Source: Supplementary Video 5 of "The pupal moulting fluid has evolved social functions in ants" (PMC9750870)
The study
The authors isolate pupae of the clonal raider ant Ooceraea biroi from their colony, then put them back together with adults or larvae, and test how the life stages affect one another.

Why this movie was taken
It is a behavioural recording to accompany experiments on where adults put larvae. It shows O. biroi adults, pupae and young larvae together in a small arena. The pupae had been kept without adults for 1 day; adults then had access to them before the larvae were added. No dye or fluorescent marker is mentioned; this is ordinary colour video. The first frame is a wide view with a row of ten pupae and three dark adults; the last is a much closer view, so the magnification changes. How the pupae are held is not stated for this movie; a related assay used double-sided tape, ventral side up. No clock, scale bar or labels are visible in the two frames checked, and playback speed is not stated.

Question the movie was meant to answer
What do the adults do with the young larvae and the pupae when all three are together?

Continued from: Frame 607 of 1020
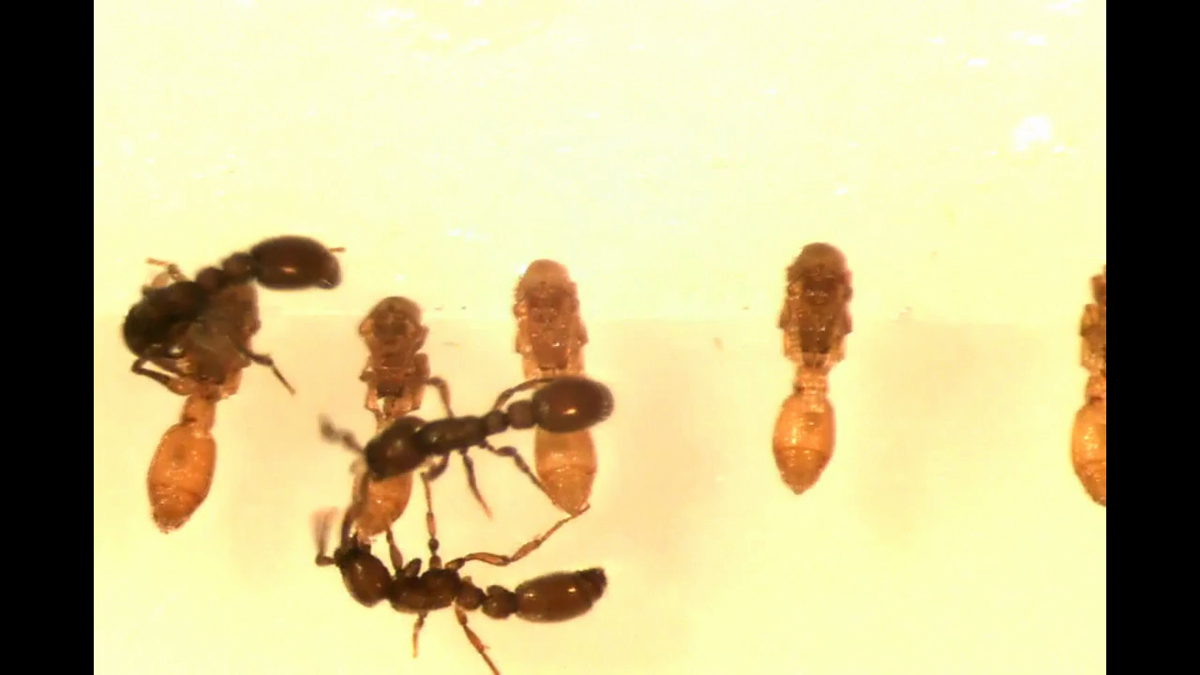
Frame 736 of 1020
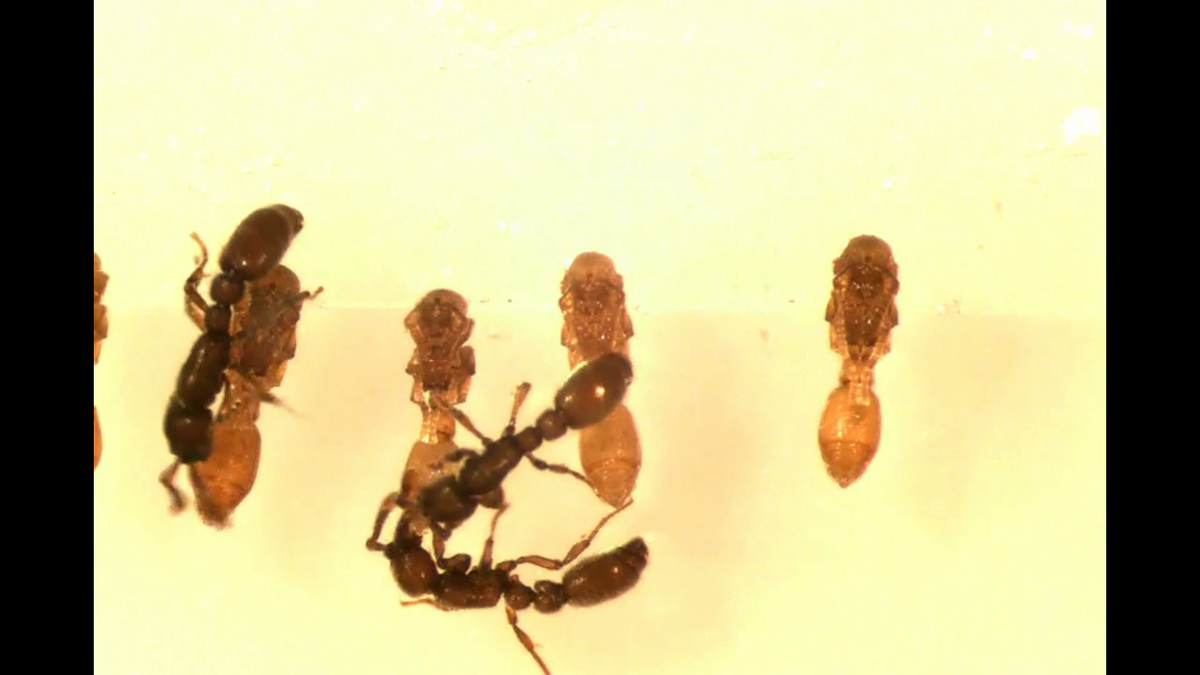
The carrier lowers its larva onto the third pupa's gaster but has probably not let go. Early on, the small pale body stands out in front of its mandibles, over the upper gaster. The worker then turns its head down toward the gaster tip, and the load shows as a speckled pale strip along the side of the head and back toward its thorax. The strip is much paler than the bare pupal cuticle beside it and matches the load seen earlier, so it is a larva rather than a bright stretch of cuticle. By the end it has begun to slip down the gaster as the head does, which favours a larva still gripped beneath the head over one already set down; the jaws themselves are hidden. Either way, it is against the pupa, where any fluid would be within reach.

The floor worker stays at the gaster tip, its head ending almost against the carrier's. Pupa, larva and nestmate could all hold it there.

The worker on the second pupa pivots quickly off its head and thorax, then works more slowly down the flank, antennating the gaster before bringing its head beside it. It has probably finished at one site and is sampling another; it carries no visible larva.

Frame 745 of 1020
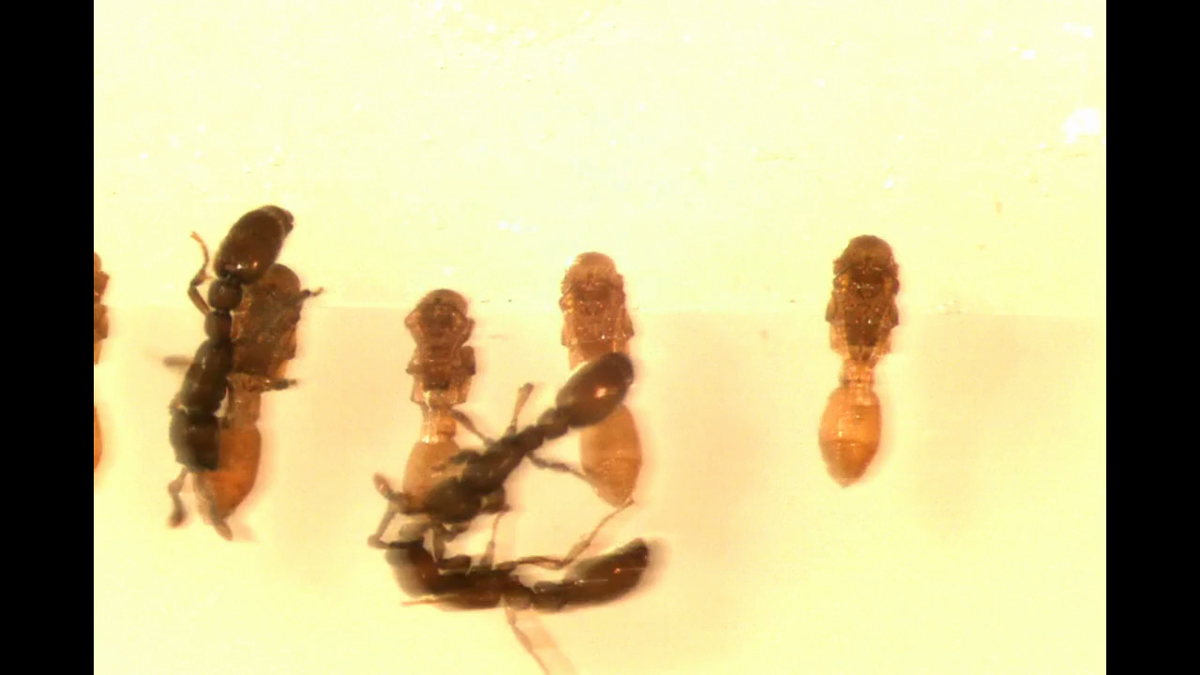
The larva is still with the carrier over the third pupa's gaster. The pale speckled strip keeps its place along the side and back of the head until blur across pupae and ants alike softens the last view. A band of bare cuticle now shows between it and the pupa's waist, where it lay earlier, so it has moved down the gaster with the head. That fits a larva held or dragged beneath the head rather than one resting where it was put. The carrier and its nestmate stay head to head over the gaster tip, with little moving except a raised antenna that swings outward above the pupa's flank.

The worker on the second pupa is more active. One antenna works along the lower gaster to its tip while a foreleg re-grips across the pupa's waist and a leg on the floor side steps. Its head stays beside the upper gaster, so it is probably bracing itself to keep inspecting this new site. Licking is not visible, and it holds no visible larva.

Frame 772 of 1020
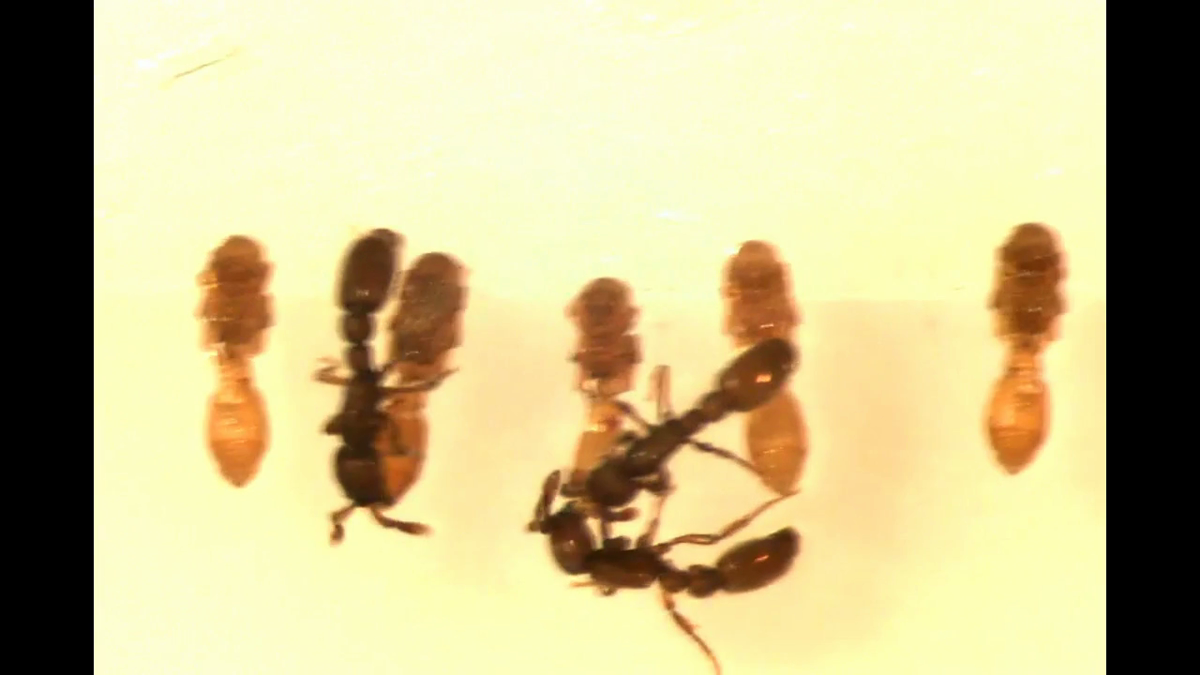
The worker on the second pupa is working along its gaster toward the tip, so tending now covers most of that pupa. It creeps forward as its rear swings off the pupal head, keeping one leg across the waist and bringing a foreleg onto the gaster. Its antennae first converge near the tip, then spread to either side of it. This slow advance fits a search for local odour or residual fluid; licking remains unseen, and it carries nothing visible.

At the third pupa, the other two stay head to head, with only antennae and legs flicking. A briefly sharper view shows bare cuticle on the upper gaster and the pale strip still pressed along the back and side of the carrier's head, so the larva most likely remains with that worker. The rest of the larva would lie beneath the head, and blur then hides the strip.

The first pupa, now fully in view, has no worker, larva or obvious droplet on it, so attention is uneven along the row.

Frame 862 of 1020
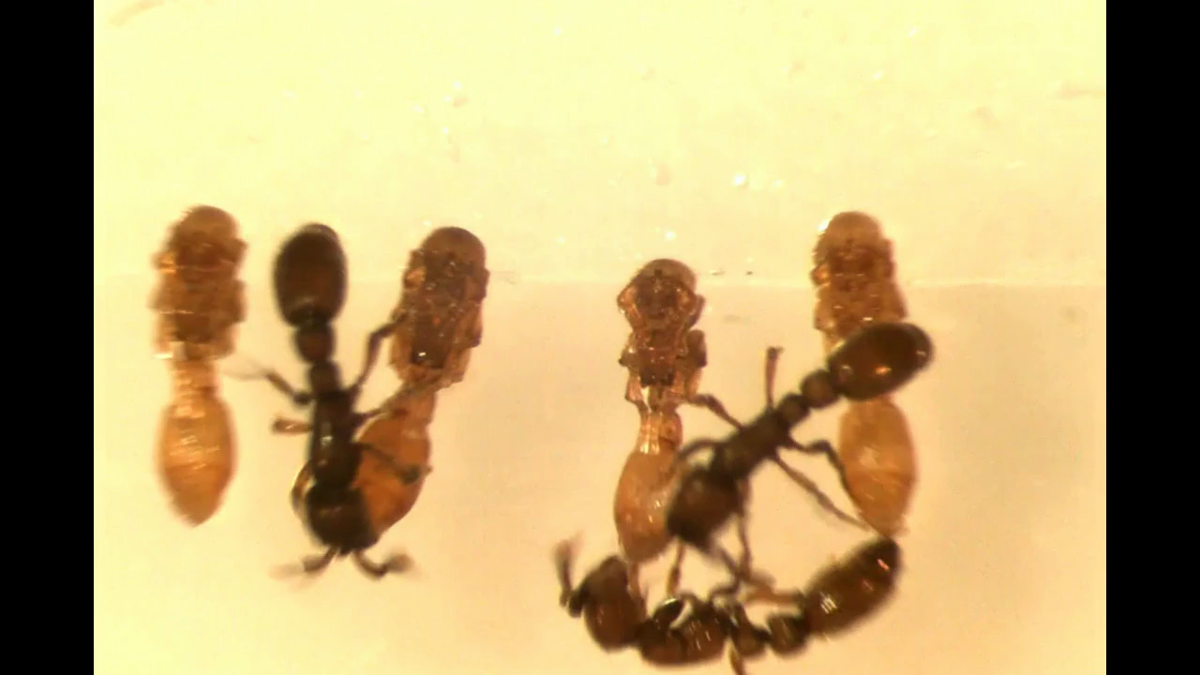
The carrier keeps its larva with it while re-inspecting the third pupa, so it has not yet settled on a site. It lifts its head from the gaster tip, sweeps to the far flank, climbs to the upper gaster with its antennae reaching beyond, then swings back along the near flank. At first the pale strip lies along the upper side of its head; as the head climbs, the strip disappears there and a pale wedge appears along the lower side instead. A body that stays next to the head through this movement is most simply a larva gripped beneath it. The last turn hides the wedge and exposes most of the gaster as smooth, bare cuticle, so no larva has been left on that part. Repeated passes over one gaster fit a search for odour, residual fluid or a place to release the larva.

The floor worker keeps its head by the tip at first, then turns it toward open floor, antennae sweeping, perhaps because its nestmate withdrew or the cue weakened.

The worker on the second pupa stays at the lower gaster, alternately folding and spreading its antennae beyond the tip while one leg reaches toward the first pupa. Its mouthparts remain hidden.

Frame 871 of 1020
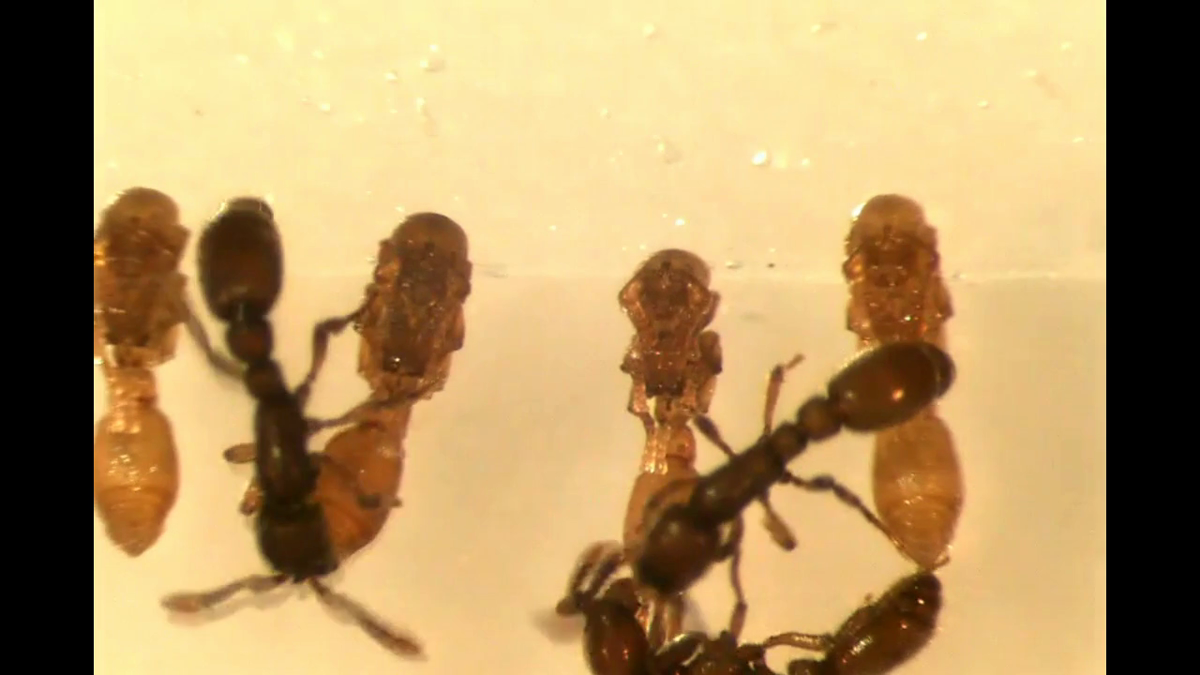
The workers stay engaged with the second and third pupae, and the floor worker's turn outward now looks like a brief scan rather than a departure. Its body stays put while it folds its antennae back beside its head, near the third pupa's gaster tip and its nestmate. That fits a return to short-range cues, though resting or cleaning the antennae is possible.

The presumed carrier eases its head from the near flank back over the lower gaster and resets a leg, probably rechecking a site it has already covered. Its mandibles are hidden. A faint pale patch along the edge of its head early on could be part of the larva, but no outline is clear; a larva gripped beneath the head would be out of sight here, so its absence from view does not argue against carriage.

The worker on the second pupa keeps its head at the lower gaster but opens its antennae from a blurred fold into a wide spread beyond the tip, probably widening its search. One leg flicks repeatedly toward the first pupa, reaching its thorax and then its waist, more likely for footing than inspection. The apparent spreading of the pupae is only the view zooming in.

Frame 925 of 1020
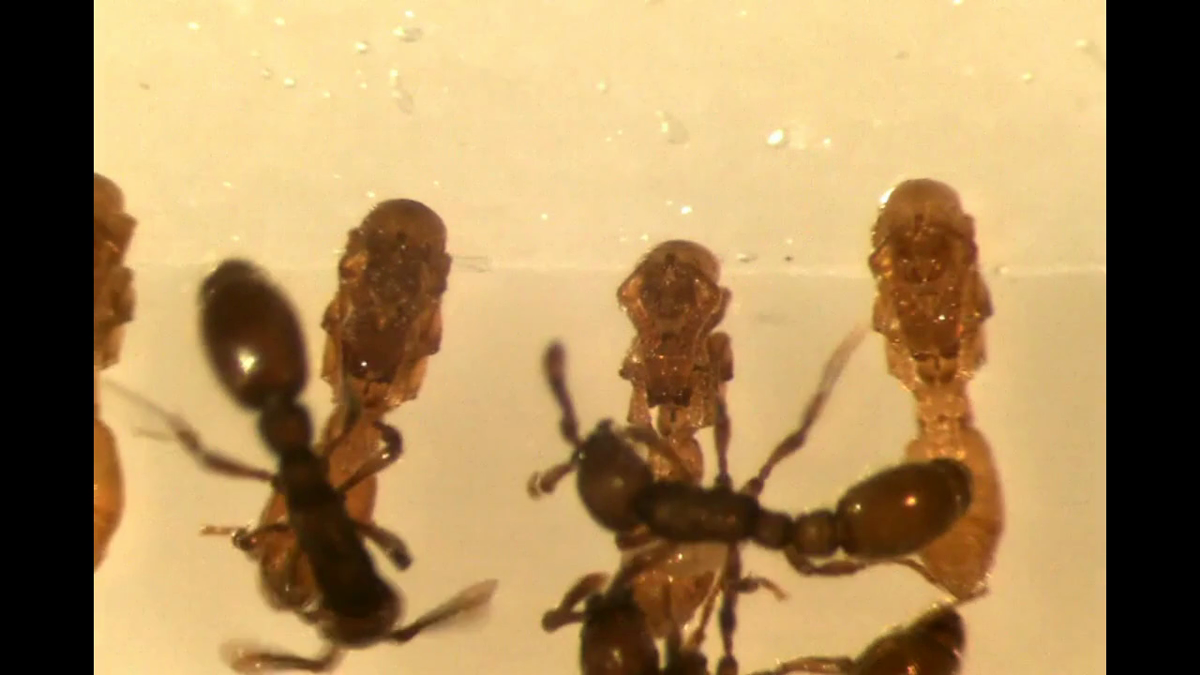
The carrier now leaves its larva on the third pupa, the first clear evidence in this movie that an adult brings the two together. As it lifts its head from the lower gaster, a pale strip shows directly beneath the head. The head then climbs on to the waist and the strip does not follow: bare cuticle opens between them, and the strip resolves into a translucent, speckled body lying from the middle of the gaster to beyond the flank. The jaws open out of sight under the head, so release is inferred from the larva staying put as the worker withdraws. One of the carrier's legs lies along the larva as it leaves, and the floor worker, still at the gaster tip, reaches an antenna or foreleg across to its inner end; either could steady it, or simply be in the way. The larva is well placed to reach any secreted fluid, but neither fluid nor feeding is visible.

The carrier swings across to the far side while its own gaster stays over the fourth pupa. It ends with its antennae reaching into the gap beside the second pupa, so it may be picking up cues there.

The worker on the second pupa first folds its antennae, then swings its head across the gaster tip and straddles the gaster, antennae spread beyond it. Its leg comes away from the first pupa, supporting the footing explanation.

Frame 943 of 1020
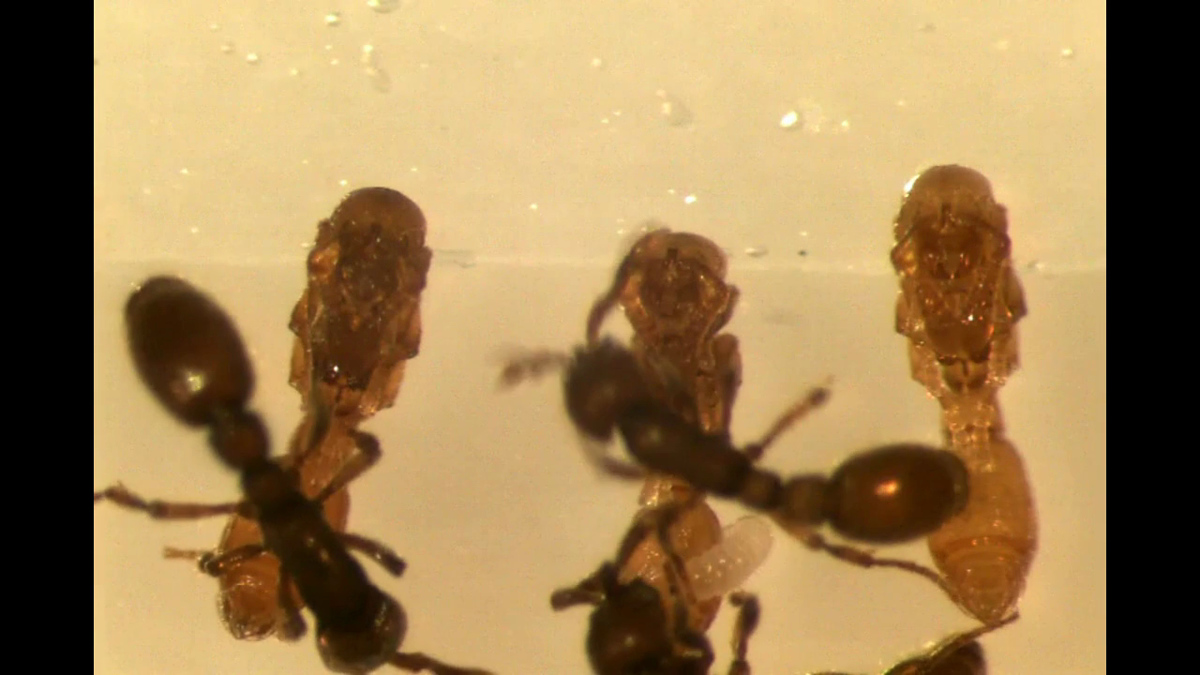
The larva stays on the third pupa as the carrier moves on, so it has been left there rather than only rested between grips. The carrier pulls its body toward the pupa's head, and a leg that lay across the larva slides off it. This uncovers the whole pale, segmented body, dotted with small spots, with one end over the pupa's lower gaster and the other jutting beyond the flank. The carrier then sweeps its antennae near the pupal head, perhaps resuming its survey, and holds no visible load.

The floor worker, whose head lies across the gaster from the larva, reaches a foreleg up over the gaster close to the larva's inner end. It may be steadying itself, inspecting the pupa or checking the larva; no grip by its mandibles is visible. The larva is well placed to reach any secreted fluid, but neither fluid nor feeding is visible. The worker on the second pupa keeps to its gaster tip.

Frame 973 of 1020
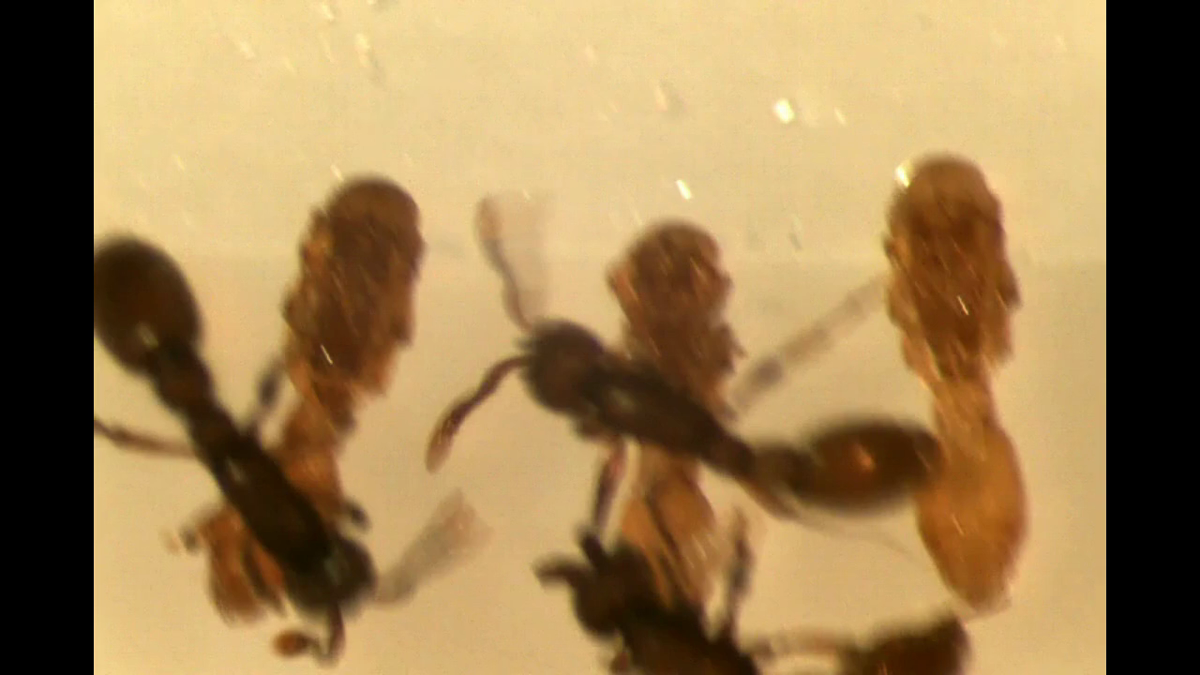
The larva stays where it was left on the third pupa after the carrier has moved off. It lies across the lower gaster with its outer end beyond the flank and keeps that position against the pupa until blur across the whole view hides it at the end, so its disappearance is no evidence of removal. About midway the floor worker sets a leg across the larva's outer end while its head stays on the other side of the gaster. That may be a foothold or a light check by touch; a grip by the mandibles is not seen.

The carrier makes no attempt to retrieve it. With a hind leg braced on the fourth pupa's thorax, it turns its head off the third pupa, sweeping its antennae toward the gap beside the second. The worker on the second pupa likewise eases back from the gaster tip and extends an antenna toward that gap. Both probably have resumed sampling. Neither larval feeding nor fluid is visible.

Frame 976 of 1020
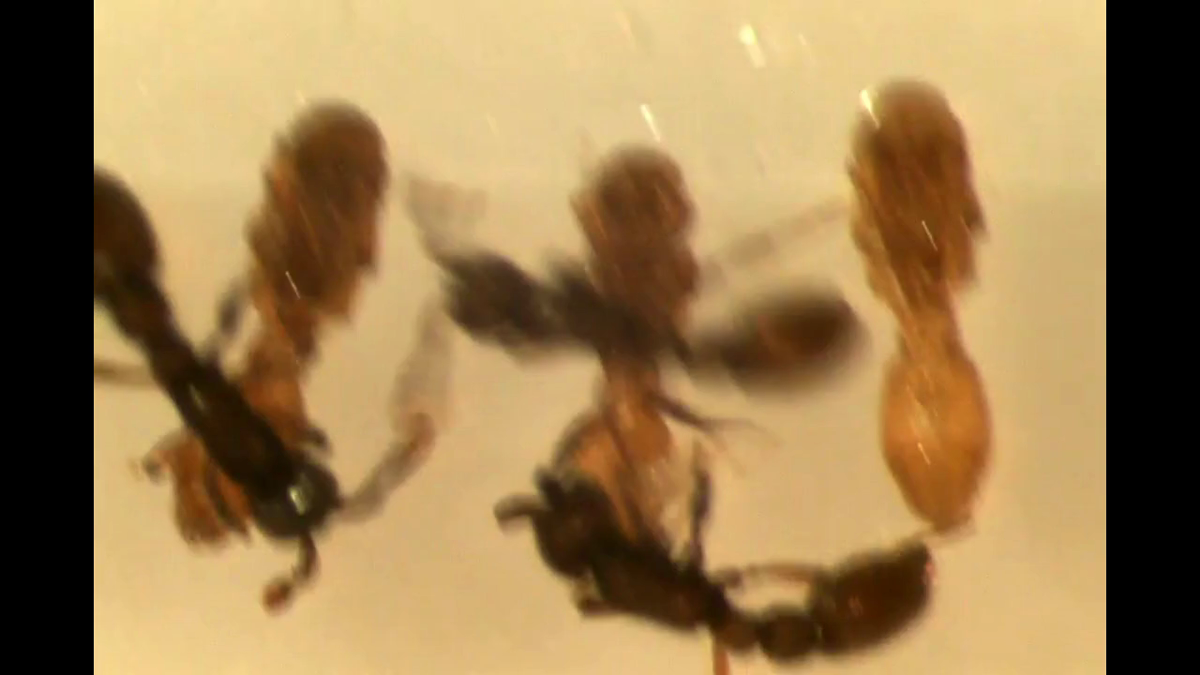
Two workers now meet across the gap between the second and third pupae, so nestmate contact joins brood inspection. The presumed carrier shifts quickly toward the second pupa, drawing its gaster clear of the fourth while a hind leg still reaches that pupa's thorax. Its lower antenna sweeps into the gap and overlaps the tip of the antenna held out by the worker on the second pupa, which otherwise stays put. This is probably brief antennation, by which ants read one another's cuticular chemistry, though crossing without touching is possible. It also suggests an alternative to my earlier reading of that gap: each worker may have been sensing the other rather than brood alone.

The floor worker keeps its head and foreparts over the third pupa's lower gaster. Pale, speckled material shows again along that flank, consistent with the larva still lying there, but its outline is unclear and feeding is not visible. The carrier moves away from it without visibly holding a load.

